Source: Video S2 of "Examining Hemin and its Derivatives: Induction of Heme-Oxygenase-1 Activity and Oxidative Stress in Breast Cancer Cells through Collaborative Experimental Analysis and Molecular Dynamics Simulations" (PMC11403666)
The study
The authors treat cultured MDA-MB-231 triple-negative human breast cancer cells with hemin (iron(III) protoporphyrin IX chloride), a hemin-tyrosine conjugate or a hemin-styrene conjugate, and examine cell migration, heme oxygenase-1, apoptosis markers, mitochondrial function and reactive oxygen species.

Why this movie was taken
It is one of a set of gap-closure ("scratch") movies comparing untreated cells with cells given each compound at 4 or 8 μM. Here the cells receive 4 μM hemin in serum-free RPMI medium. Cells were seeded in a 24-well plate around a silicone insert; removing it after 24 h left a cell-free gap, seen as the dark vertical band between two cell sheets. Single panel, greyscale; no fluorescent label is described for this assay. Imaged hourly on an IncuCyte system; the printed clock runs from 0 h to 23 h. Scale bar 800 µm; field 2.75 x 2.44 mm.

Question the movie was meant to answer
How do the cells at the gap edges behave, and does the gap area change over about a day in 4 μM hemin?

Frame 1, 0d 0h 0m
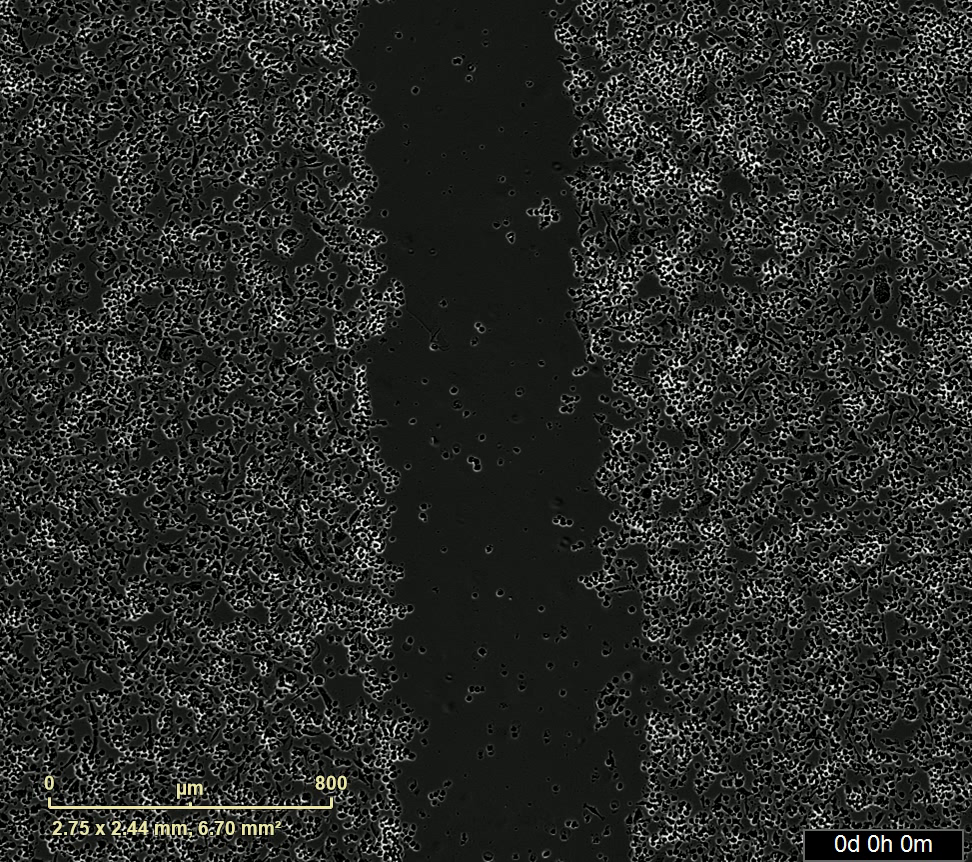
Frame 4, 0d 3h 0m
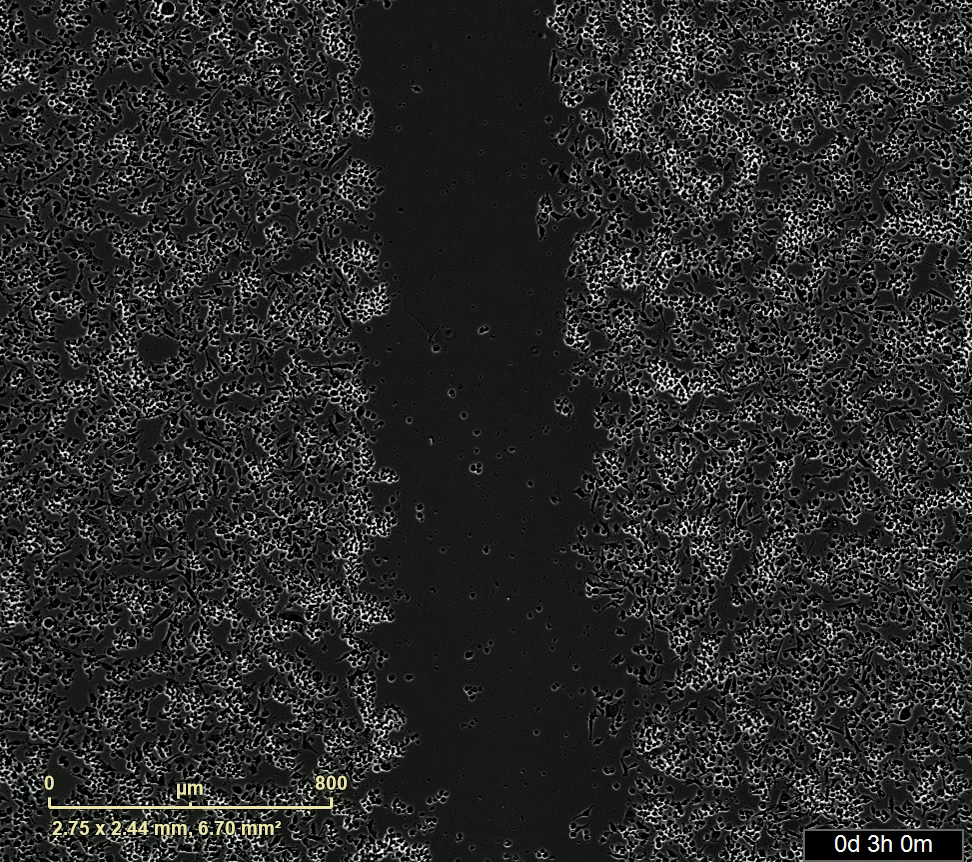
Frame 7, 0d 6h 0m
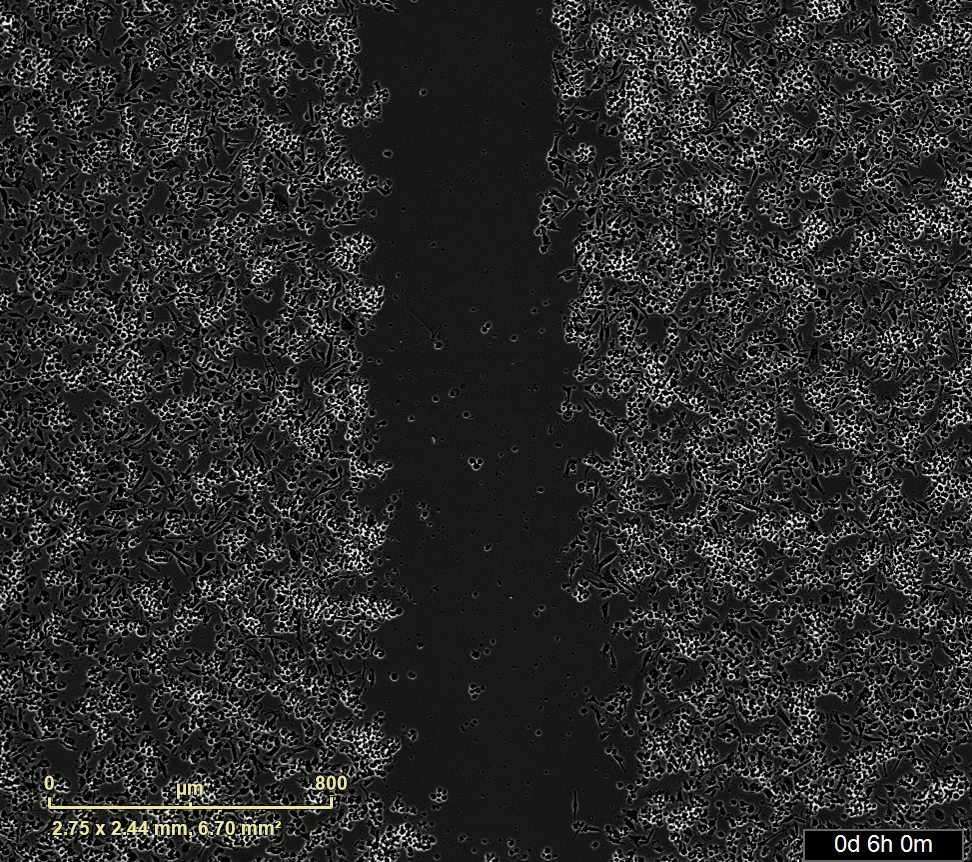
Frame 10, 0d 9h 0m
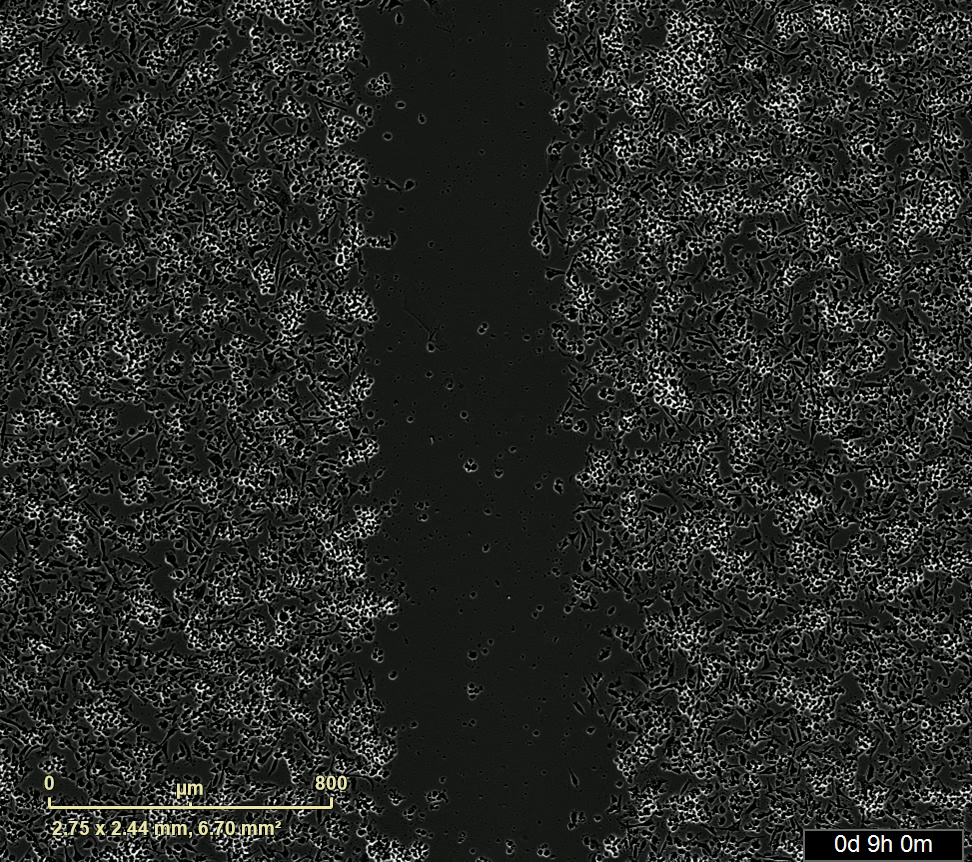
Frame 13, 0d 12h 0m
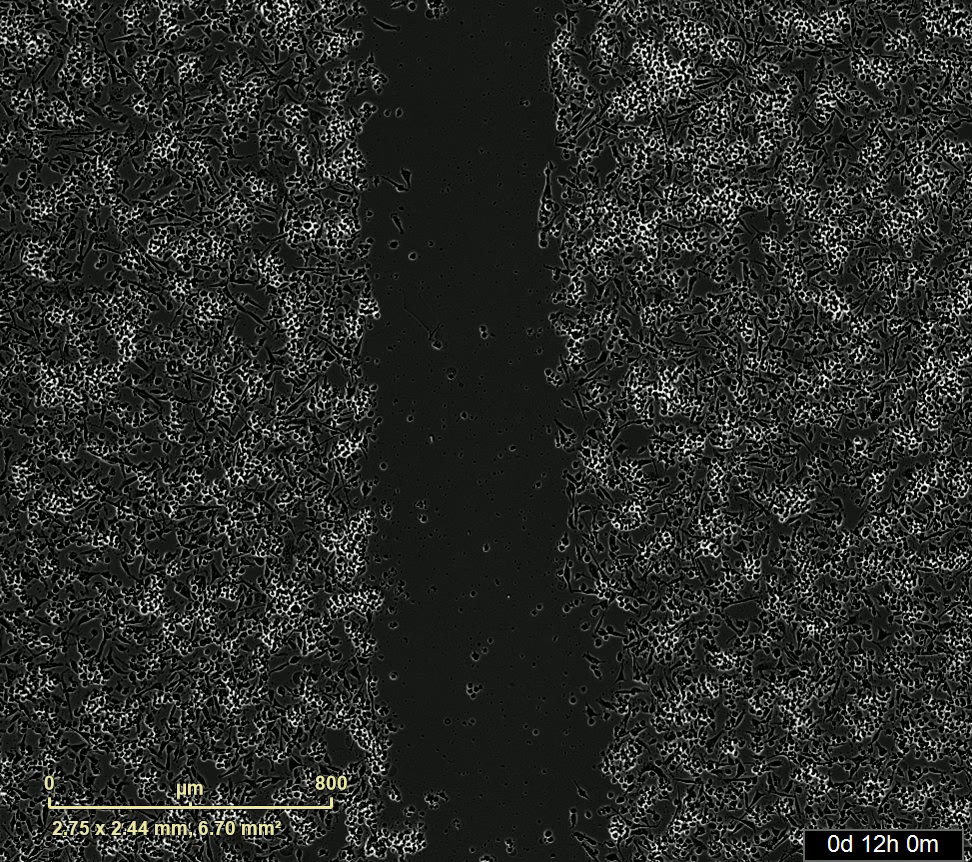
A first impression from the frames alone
The right front changes from slanted to nearly straight, then almost stops, as if meeting a fixed line. Seen: the right edge starts slanted, with the gap widest at the bottom. Its lower and middle parts gain most (about 130 µm against 50-95 µm higher up in the notes). After about 16 h the front is near-vertical and adds little, although cells behind it keep moving and leave bare space. Inference: this looks like refilling of a thinned strip up to an old insert boundary where residue, a surface step or missing matrix halts cells, rather than gradual slowing of migration. If so, the assay partly reads insert geometry and not motility or the hemin response. The notes report that untreated margins also straighten.

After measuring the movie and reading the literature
Cell sheet fills to a line, then stops
In this gap-closure test one ragged cell edge filled in until nearly straight and then almost stopped, its parts halting at different times on about the same line, and untreated cells also ended on a straight edge, so part of the measured "closure" may reflect the culture surface rather than the drug, which was not tested.

The tests that would decide the cause, overlaying the insert footprint, recoating the gap or scratching instead, cannot be done with these files. What follows is a well-measured behaviour with an untested cause.

The right edge of this hemin-treated sheet straightens and nearly stops. With drift and the duplicated last frame removed, its tilt halves from 5.6 to 2.8 degrees. The lowest quarter gains about 149 um and the upper half about 65 um. The top quarter gains about 60 um early and then stands still: between 6 and 16 h it moves 0.3 um/h while the bottom half of the same edge moves 6 um/h. Drug, medium and time are shared, so uniform slowing does not explain this edge. A line drawn through the early upper plateau predicts the bottom's final place within 3 um, though its slope used late frames and the second quarter overshot by 14-22 um. The lower half still creeps at 2.4-2.7 um/h.

This staggered stop is shown on one edge of twelve, in six movies. Straight, nearly fixed late edges are commoner, six of twelve, including both untreated edges, so hemin is not needed. In 8 uM hemin, chains of stretched cells lie on a straight edge with bare plastic behind; in untreated cells a single file already stands there at time zero.

Much does not fit. The left edge here and in 8 uM hemin fails to converge. 4 uM H-Tyros straightens by losing protruding cells rather than by advancing. At 4 uM H-Styr cells cross the gap, yet speed falls on "arrival" there too, so that measure is not specific. At 8 uM H-Styr cells barely move and the edge stays ragged. Arrival time does not track distance significantly. Untreated left slows evenly along its height, and cells behind slow slightly in main and clearly in 8 uM hemin. Nothing optical marks a line, and late gap widths range from 280 to 467 um.

I put a surface boundary near the insert wall at about 50%, gradual slowing next. The paper's Figure S2c shows mean gap area and the text credits the compounds; its untreated curve shows no plateau. The nearest paper opened, PMC3110254, suspects insert residue but found no effect on migration. This is a modest new case of a known assay concern.

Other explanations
1. Gradual slowing (serum starvation or compound). About 0.25. For: serum-free medium; untreated left slows evenly; texture turnover falls a little in main (hourly correlation 0.269 to 0.304, right) and clearly in 8 uM hemin (0.319 to 0.454, right). Against: in one well at the same hours, top 0.3 and bottom 6.0 um/h. It explains some edges better than a boundary does.

2. Density or damage differences: the lower part began further back, had more space and filled until even. About 0.12. Explains unequal gains; less well why sparse single-file cells stay on a line. Not tested by counting cells.

3. Front smoothing by cell-cell tension. About 0.1. For: aligned edge cells. Against: MDA-MB-231 are weakly cohesive (established knowledge) and gapped chains sit on the line. Not tested by cutting or staining.

4. Imaging or drift artefact: under 0.03.

8 uM H-Styr, 1 movie: cells become nearly static (0.41 to 0.69 left) and the edge stays ragged. This suggests straightening needs motile cells. 4 uM H-Styr, 1 movie: cells cross where some already lay in the gap at 0 h; a leaked insert or a compound effect would both fit.

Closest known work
Nearest: PMC3110254 (opened), Parafilm inserts on culture plastic. Same: authors speculate that removal leaves a cell-repellent residue that serum or fibronectin masks. Differs: Parafilm, ARPE-19/MDCK; they found no migration difference on treated surfaces (p=0.853) and wounds filled by 18 h, which counts against a residue. Left as new: time-resolved halting of different parts of one front near one line, on one edge, after a silicone insert.

PMC11032384 (opened): matrix in a barrier-assay gap is hard to control because protein may adsorb after barrier removal. Same caveat; no stopping line in the passages read.

PMC3986826 (opened): ring barrier assay with MDA-MB-231; collagen promotes migration. No stopping line in the passages read.

PMC7991799 (opened): scratch closure is non-linear and edges grow irregular with time, opposite to the straightening here.

PMC7017285 (abstract only): fibroblast adhesion at adhesive/non-adhesive borders.

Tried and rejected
Optical trace of the line in early cell-free pixels: none. Round versus elongated gap cells: main right, elongated 0.36 at 20-120 um inside the line, 0.12 at 120-300 um, but few objects counted repeatedly; inconclusive. Arrival time against distance: not significant. Before/after-arrival speed: also drops in 4 uM H-Styr without a line, so no longer used as evidence. Gain-versus-offset slope near 1: nearly built in. Parallel late edges as an insert sign: not consistent across wells. Edge alignment does not rise everywhere: untreated right 0.19 to 0.20, main left -0.07 to -0.05, 4 uM H-Styr right 0.12 to 0.08, 8 uM H-Styr right -0.07 to -0.11. First drift correction of the untreated movie failed (false jump of about 100 um) and was replaced; its values in a check are not used, apart from drift-independent width.

